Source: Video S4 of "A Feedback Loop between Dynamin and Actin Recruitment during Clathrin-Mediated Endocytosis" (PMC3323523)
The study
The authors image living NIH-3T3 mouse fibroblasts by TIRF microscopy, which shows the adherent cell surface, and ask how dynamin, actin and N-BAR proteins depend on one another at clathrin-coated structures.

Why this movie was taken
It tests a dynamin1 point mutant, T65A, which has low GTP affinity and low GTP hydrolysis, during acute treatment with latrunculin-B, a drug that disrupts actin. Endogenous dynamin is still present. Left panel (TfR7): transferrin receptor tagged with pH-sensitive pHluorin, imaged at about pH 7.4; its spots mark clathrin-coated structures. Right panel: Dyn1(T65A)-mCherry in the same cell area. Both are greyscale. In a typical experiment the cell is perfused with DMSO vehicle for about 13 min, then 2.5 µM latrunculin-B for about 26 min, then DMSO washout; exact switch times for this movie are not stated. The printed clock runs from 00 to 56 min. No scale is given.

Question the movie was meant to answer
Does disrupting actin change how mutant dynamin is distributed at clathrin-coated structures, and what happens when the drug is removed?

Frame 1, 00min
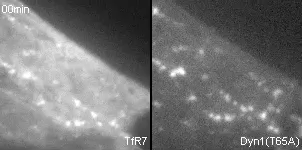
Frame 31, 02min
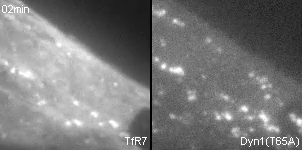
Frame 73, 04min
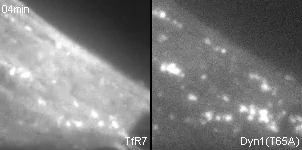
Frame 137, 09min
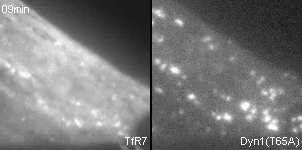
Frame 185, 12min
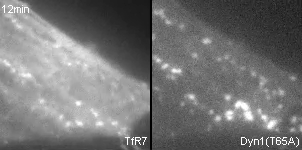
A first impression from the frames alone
Dynamin puncta lie inside the receptor-dark notch, so the notch may border a second cell that expresses mutant dynamin but little TfR7. Seen: Dyn1(T65A) puncta sit at the far end of the field throughout, where the matching TfR7 area is dark. Under the drug they form a tight group separated from the main cell by a widening dark gap in the dynamin channel. After washout the gap narrows and the group becomes a brighter, hazier mass (about 46-54 min). The earlier notes called this a membrane remnant, but a remnant of this cell should carry TfR7 haze. Inference: this is a neighbouring cell or process with mCherry only. If so, the notch is a cell-cell border that opens under latrunculin, and the movie contains a second, independent response: compact under drug, looser after. A TfR7-poor part of the same cell, or channel misregistration, could look alike; the inland row registers well between the panels.

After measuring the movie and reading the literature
A receptor-poor neighbouring cell shares the dynamin view
In this one movie, three mutant-dynamin spots beyond a dark gap most likely belong to a second cell that makes much less of the tagged receptor, and their pattern freezes under the actin drug much as the main cell's does.

No test available here can show a cell-cell border: the field is cropped and has no membrane marker. The second cell is therefore an inference, from one movie and one fully testable punctum.

What is seen is simple. Three mutant-dynamin puncta lie at the right border beyond a dark notch, and the group is there throughout, though single spots come and go. The panels are offset by about 6 pixels vertically and 2-3 horizontally near the notch, but correcting this leaves the group outside the main cell's receptor edge at all 22 times sampled.

The best evidence for a different cell is colour ratio. The testable punctum has the lowest receptor-to-dynamin ratio in four of four windows (0.03-0.14), while bright main-cell puncta never fall below 0.33 in 53 window-measurements. Dim main-cell puncta do reach 0.14-0.23. A faint receptor spot lies under the punctum at the correct offset, which partly meets the first reader's own condition for refutation. 'Receptor-poor' fits better than 'mCherry only', unless that spot is bleed-through.

The group behaves like living membrane: its six-minute pattern correlation goes 0.46, 0.93, 0.74 before, during and after drug. The main cell does the same, with 36 of 39 tiles rising under drug. So the freeze argues against debris but does not distinguish the two cells.

Two parts of the first reading fail. The gap does not clearly open under latrunculin: 10 pixels before, 12.5 during, inside the pre-drug range of 8-15. Nor is there an independent washout response. Near 43-44 minutes all three notch puncta fade, but so do three of the five main-cell puncta facing the gap, and none of 25 farther away. Lifting, retraction or a regional focus change at that corner could each do this; the cause is untested. The later recovery is mainly a rise in haze.

The likeliest account is a neighbour that took up the same two plasmids in another proportion (about 75%); a hidden part of the same cell is the main rival (about 17%). Unequal co-expression is well documented (also). None of five other movies shows such a group by eye, which is expected of chance. The source paper does not mention it in the passages read or the figures opened, including Figure S5 and Table S1. The practical point is that these puncta should not be counted as coated structures of the imaged cell. As biology the finding is ordinary.

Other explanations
1. Receptor-poor part of the same cell, joined off-screen: about 17%. FOR: continuity cannot be seen; faint TfR registers; the tip of the main cell facing the gap fades with the group (3 of 5 puncta). AGAINST: ratio step; diffusible TfR should equalise (established knowledge).
2. Remnant or retraction fibres of the main cell: about 4%. AGAINST: present from frame 1, changing puncta; nearby fibre-like strands are TfR-bright; recovers after washout.
3. Misregistration: about 1%. The offset is real but does not close the gap.
4. Copied image, pHluorin bleed or inert aggregates: about 3%. Best template match 0.73, not a copy; TfR is dark there; puncta change before drug.
The washout fade is a separate question: local lifting, retraction, or a regional focus/illumination change near that corner fits, because both sides of the gap fade and 0 of 25 farther puncta do. Not resolved.

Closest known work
PMC3219669 (opened), the nearest: separately transfected plasmids give widely varying ratios and cells expressing only one protein. Same principle; different proteins and no drug. Left as new: only that this movie probably holds such a cell at its edge. PMC12297979 (opened): incomplete Lipofectamine co-transfection, different cells, flow cytometry. PMC3323523 (opened): same movie, T65A enrichment kept under drug; no second cell. PMC2731173 (abstract only): pits versus plaques, background. Searches 24-26 and 33-35 gave no closer case.

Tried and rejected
My own earlier reading, that the group fades at washout while the main cell brightens, was rejected: it compared the group with a distant patch; puncta facing the gap fade too. Copy/mirror test: no match. Misregistration: offset too small. Frame-by-frame TfR-dynamin correlation at N1: 0.56-0.62 over long spans, 0.18 within drug, with large lagged values from slow drift; not used. TfR haze against halo: inconclusive. First registration script crashed, rerun in a check.

